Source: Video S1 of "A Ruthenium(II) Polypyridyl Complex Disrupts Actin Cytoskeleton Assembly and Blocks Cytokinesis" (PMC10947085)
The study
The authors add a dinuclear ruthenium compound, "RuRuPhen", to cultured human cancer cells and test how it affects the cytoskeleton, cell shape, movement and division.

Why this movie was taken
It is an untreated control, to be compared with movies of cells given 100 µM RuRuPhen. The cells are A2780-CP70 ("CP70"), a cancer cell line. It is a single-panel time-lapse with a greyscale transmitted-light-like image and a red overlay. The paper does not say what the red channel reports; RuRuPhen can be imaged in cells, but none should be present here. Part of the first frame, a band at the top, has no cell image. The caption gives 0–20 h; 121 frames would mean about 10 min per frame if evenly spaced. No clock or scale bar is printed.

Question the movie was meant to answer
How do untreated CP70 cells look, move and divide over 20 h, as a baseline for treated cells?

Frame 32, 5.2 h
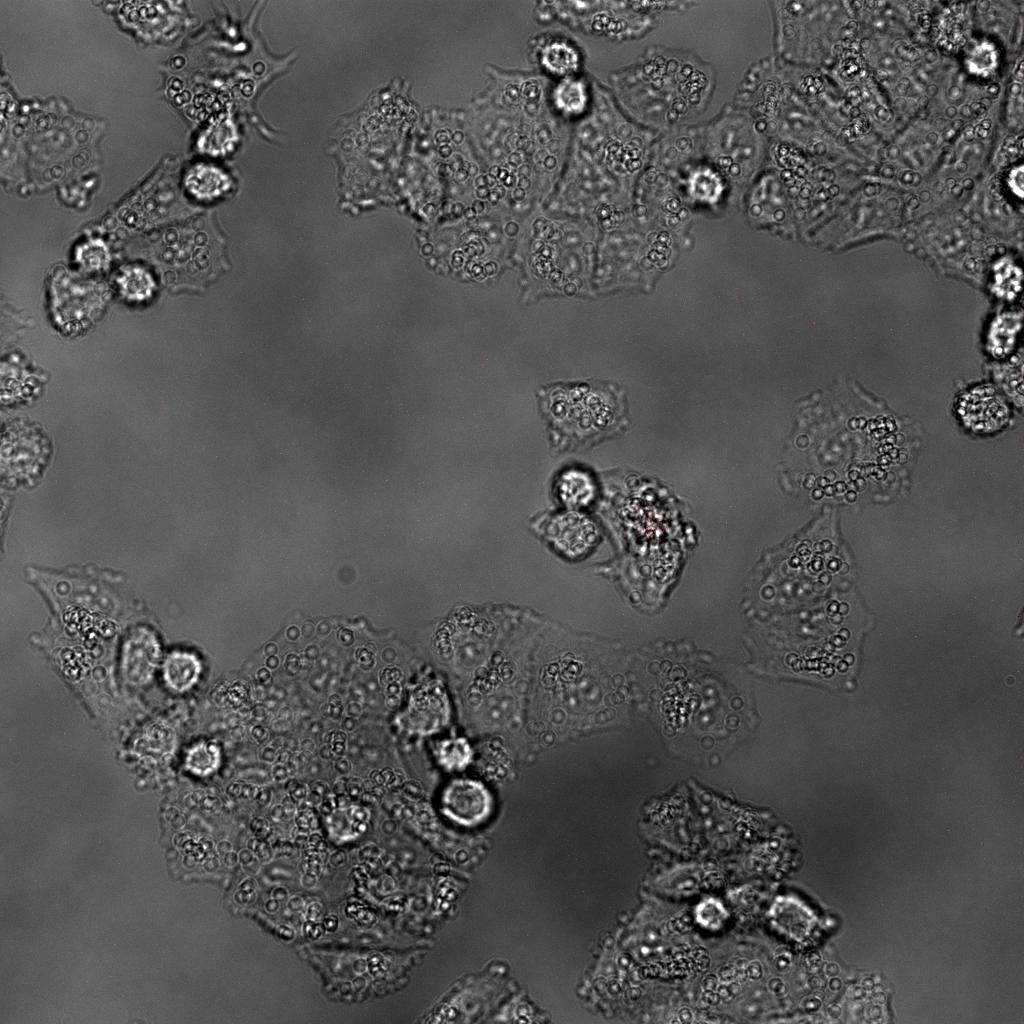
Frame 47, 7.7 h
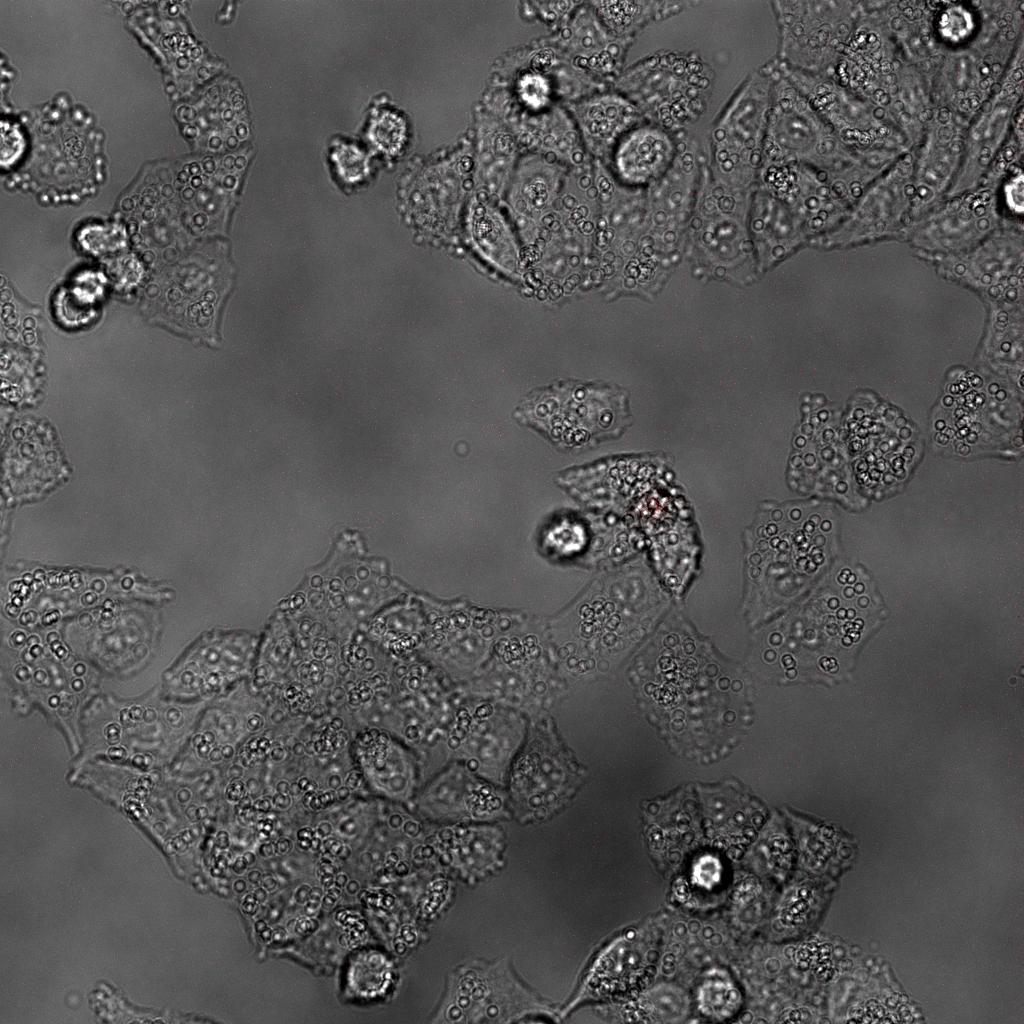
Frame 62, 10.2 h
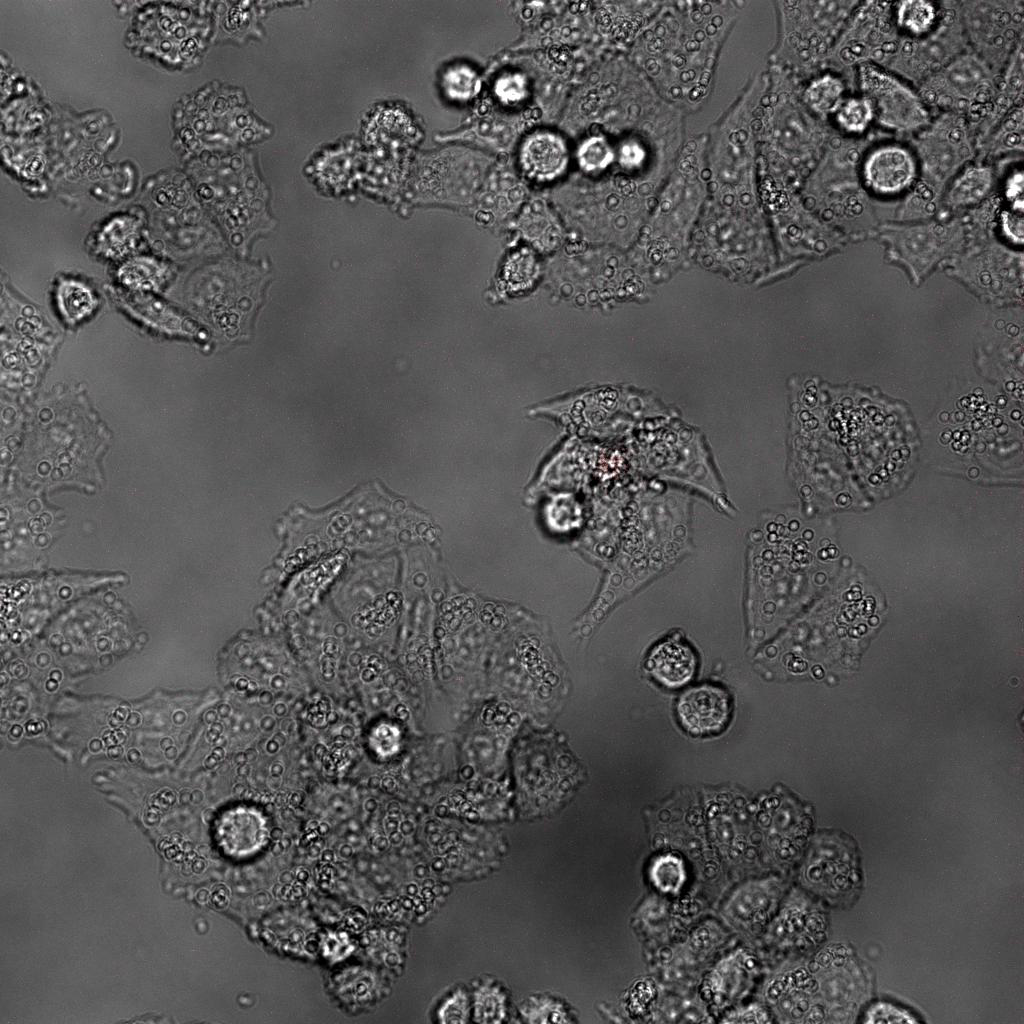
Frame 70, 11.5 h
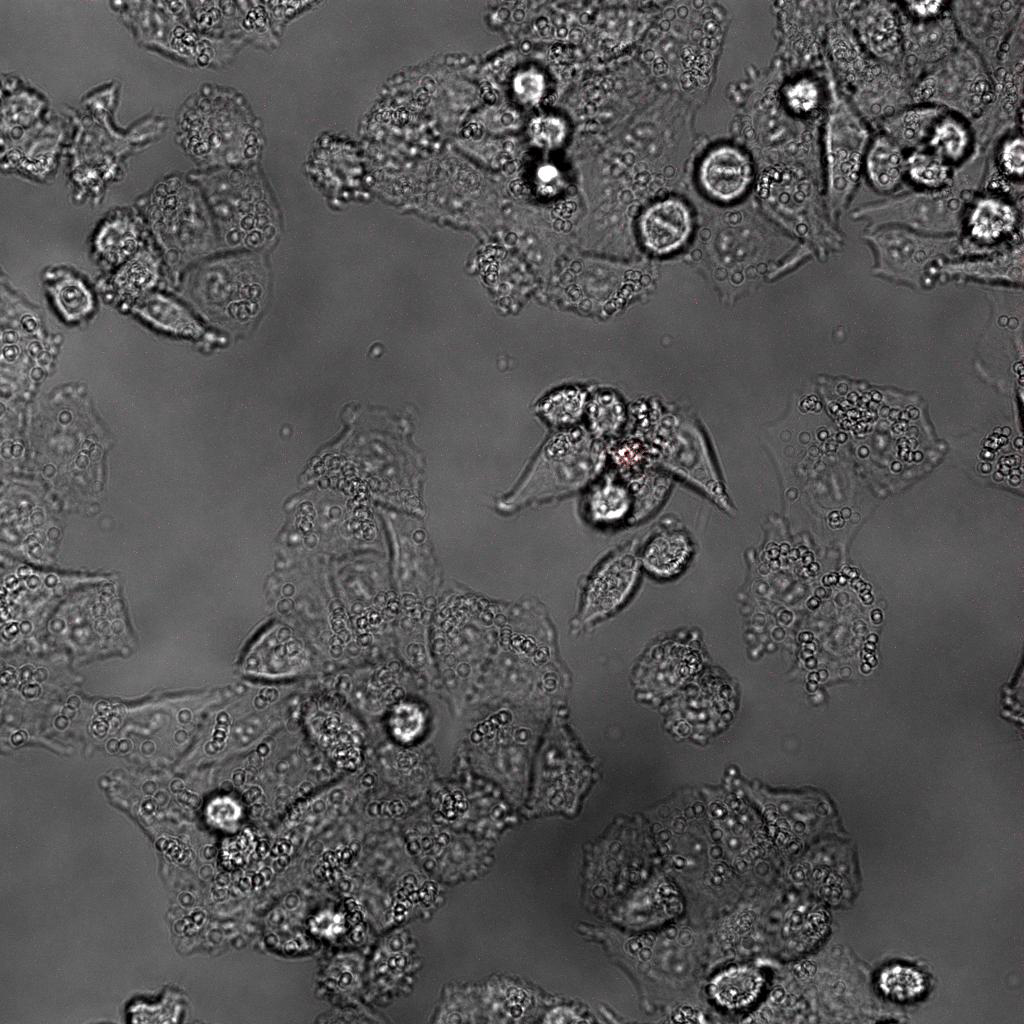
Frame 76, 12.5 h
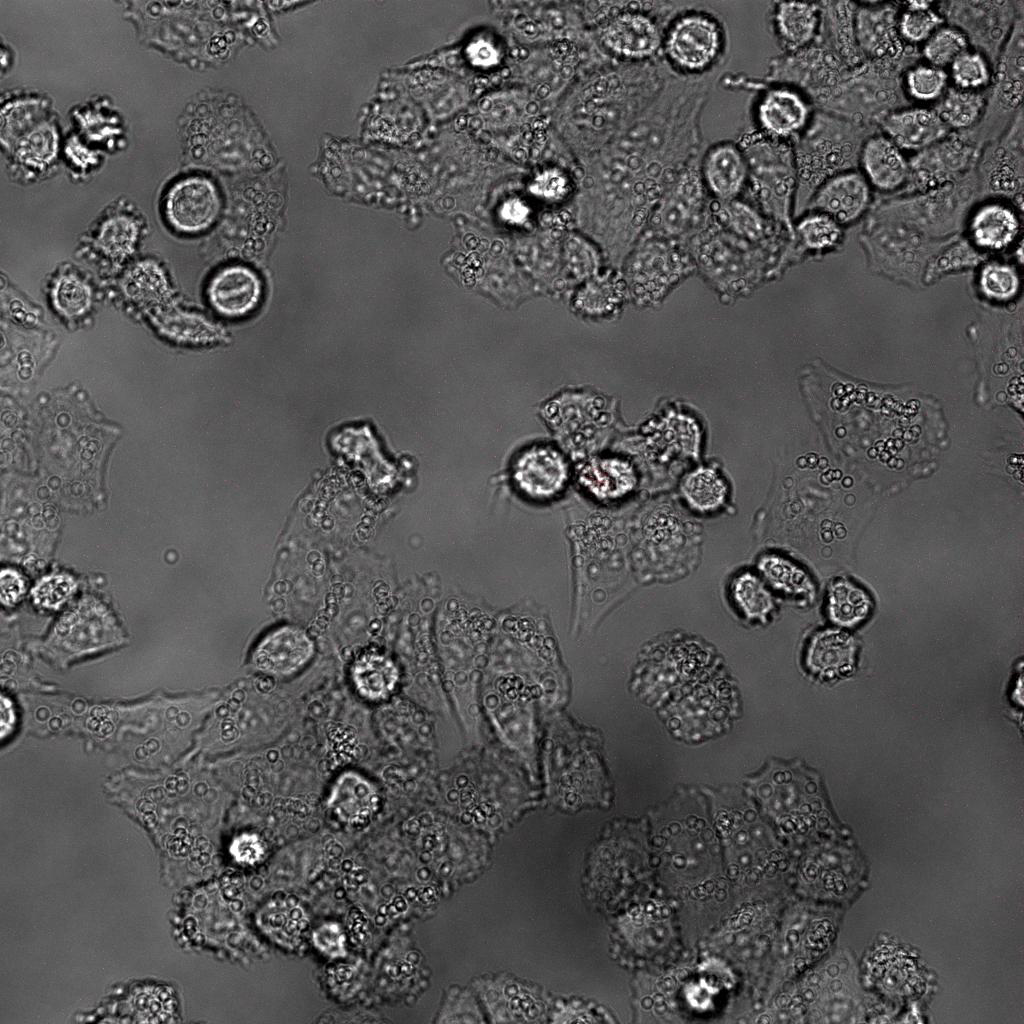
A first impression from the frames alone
A daughter that stayed compact for about 11 h apparently completes a full cell cycle and divides. Seen: one product of the 4.8 h division stays small, bright and round while its sister flattens. A compact body can be followed at the same site through 12.5 h, is larger and briefly angular around 13.5 h, is a full-sized sphere at 14.7-15.7 h, and is two cells by 16.2 h. If it is one cell, its interval (about 11.3 h) matches that of well-spread cells in the same field (about 11 h). Established: many normal adherent cells need spreading to pass G1, and transformed cells can lose that need. Inference: in this line cycle length may be largely uncoupled from spreading, so roundness marks neither mitotic arrest nor death. The weak point is identity in the crowded group at 12-13 h.

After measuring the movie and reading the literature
One cell that never flattened still divided
In an untreated cancer cell culture, one newborn cell stayed compact for about 11 hours while its sister flattened, and still divided about an hour after the sister did; it was the only one of eight long-lived compact cells in that film that was seen to divide again.

The tests that the wider claim needs are a cell-cycle reporter, an image of adhesion to the dish, and several compact cells followed to division. The first two are absent from these movies. The third came out weak: only 1 of 8 compact bodies tracked for at least 5 h was seen to divide while compact, and 0 of 9 viewed in the second untreated-type movie.

That one case is sound. A cell divides at frame 30 (4.8 h). One daughter flattens by about frame 34; the other stays small and bright beside or over it. The doubtful interval at 11-13 h was viewed frame by frame and positions were read from detections, because the automatic link failed at frame 67. Debris slides over the cell in frames 72-76, yet its outline remains. Five neighbouring divisions each have their own parent and products, leaving no spare cell to replace it. It is a sphere at frames 96-97 and two cells at 98.

Its interval is 11.3 h. Its flat sister took 10.2 h, and two other spread cells in the group about 10.9 and 11.4 h. Radius rose from about 21 to 27 px, with a dip at frames 67-73, and it ended smaller than its mother. It was therefore an interphase cell that grew, rather than one arrested in mitosis or dead.

Several facts argue against generality. T0 was undivided about 11.0 h after birth, when the movie ended. T3 flattened after 7 h or more. A body that may be T1 would have gone about 15 h without dividing. The others were lost in crowds, at the frame edge or at the movie's end. The studied cell was also oval and lower in contrast from frame 74 to 90, so partial spreading is a live alternative.

The paper's Figure S6a scores what appears to be this field as round or spread, with about 10-28% of control cells round. It does not follow cells, and Figure 5a shows only a pair that flattens. The passages read do not mention compact daughters.

Nearest known work shows that cycling cells can progress while rounded by drugs (PMC3535415), and that floating cells of adherent cancer lines proliferate (PMC8124513). What remains new is one spontaneous sister pair in CP70. It shows that a compact outline does not by itself mean mitosis or death; it does not show that cycle length is independent of spreading.

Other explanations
1. Identity swap at 11-13 h. For: 10-min interval, a 28 px jump, label passing over, failed automatic link. Against: adjacent-frame viewing, positions, closed lineage. About 7%.
2. C dead or arrested, another cell divided. For: other compact bodies show no division. Against: enlargement, two products at frame 98 and no leftover body. About 3%.
3. Partial spreading sufficed: C oval and weaker in contrast at frames 74-90. Against: no thin margin visible, but brightfield cannot show basal contact, and beads lower the score too. About 50%; compatible with the observation, narrows the interpretation.
4. Most long-lived compact cells do not cycle and C is an exception. For: 1 of 8, T0, possibly T1. Against: most of the seven are censored by movie end, frame edge or crowding. About 35%.
5. Label debris caused the compact shape. Against: C was compact about 7 h before the label moved onto it, and T0 and T3 are compact without label. About 3%.

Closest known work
Nearest: PMC3535415 (opened, passages). Cycling mammalian cells such as N2A progress through G1 and a cycle while kept rounded by actin inhibitors. Same: cycling without spreading. Differs: drug-forced, other cells, synchronised populations and binucleation read-out. Left as new: one spontaneous, undrugged CP70 cell timed against its flat sister, with a seen cleavage into two.
PMC8124513 (opened, passages): spontaneously floating cells of adherent cancer lines are viable; C33a in low-attachment plates doubles in about 32 h v 19.4 h adherent. Same: unattached cancer cells proliferate. Differs: bulk, slower, other lines.
PMC3741384 (opened, passages): cells lacking the G1 adhesion block cycle in suspension but stall in cytokinesis. Differs: C separates into two round cells.
PMC6122981 (abstract opening only): adhesion changes through the cycle; background.
Searches returned no sister-pair record in this line; they cover titles and abstracts only.

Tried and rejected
Automatic link with a 22 px gate failed at frame 67; replaced by hand reading of detections and full-resolution viewing. Radii at frames 74-86 are not used. A second complete compact cycle was sought and not found: seven other tracks in the main movie, nine in the second control-type movie. Tests not possible here: cell-cycle reporter, adhesion imaging, longer movie for T0, tracking in treated movies (no calls left).

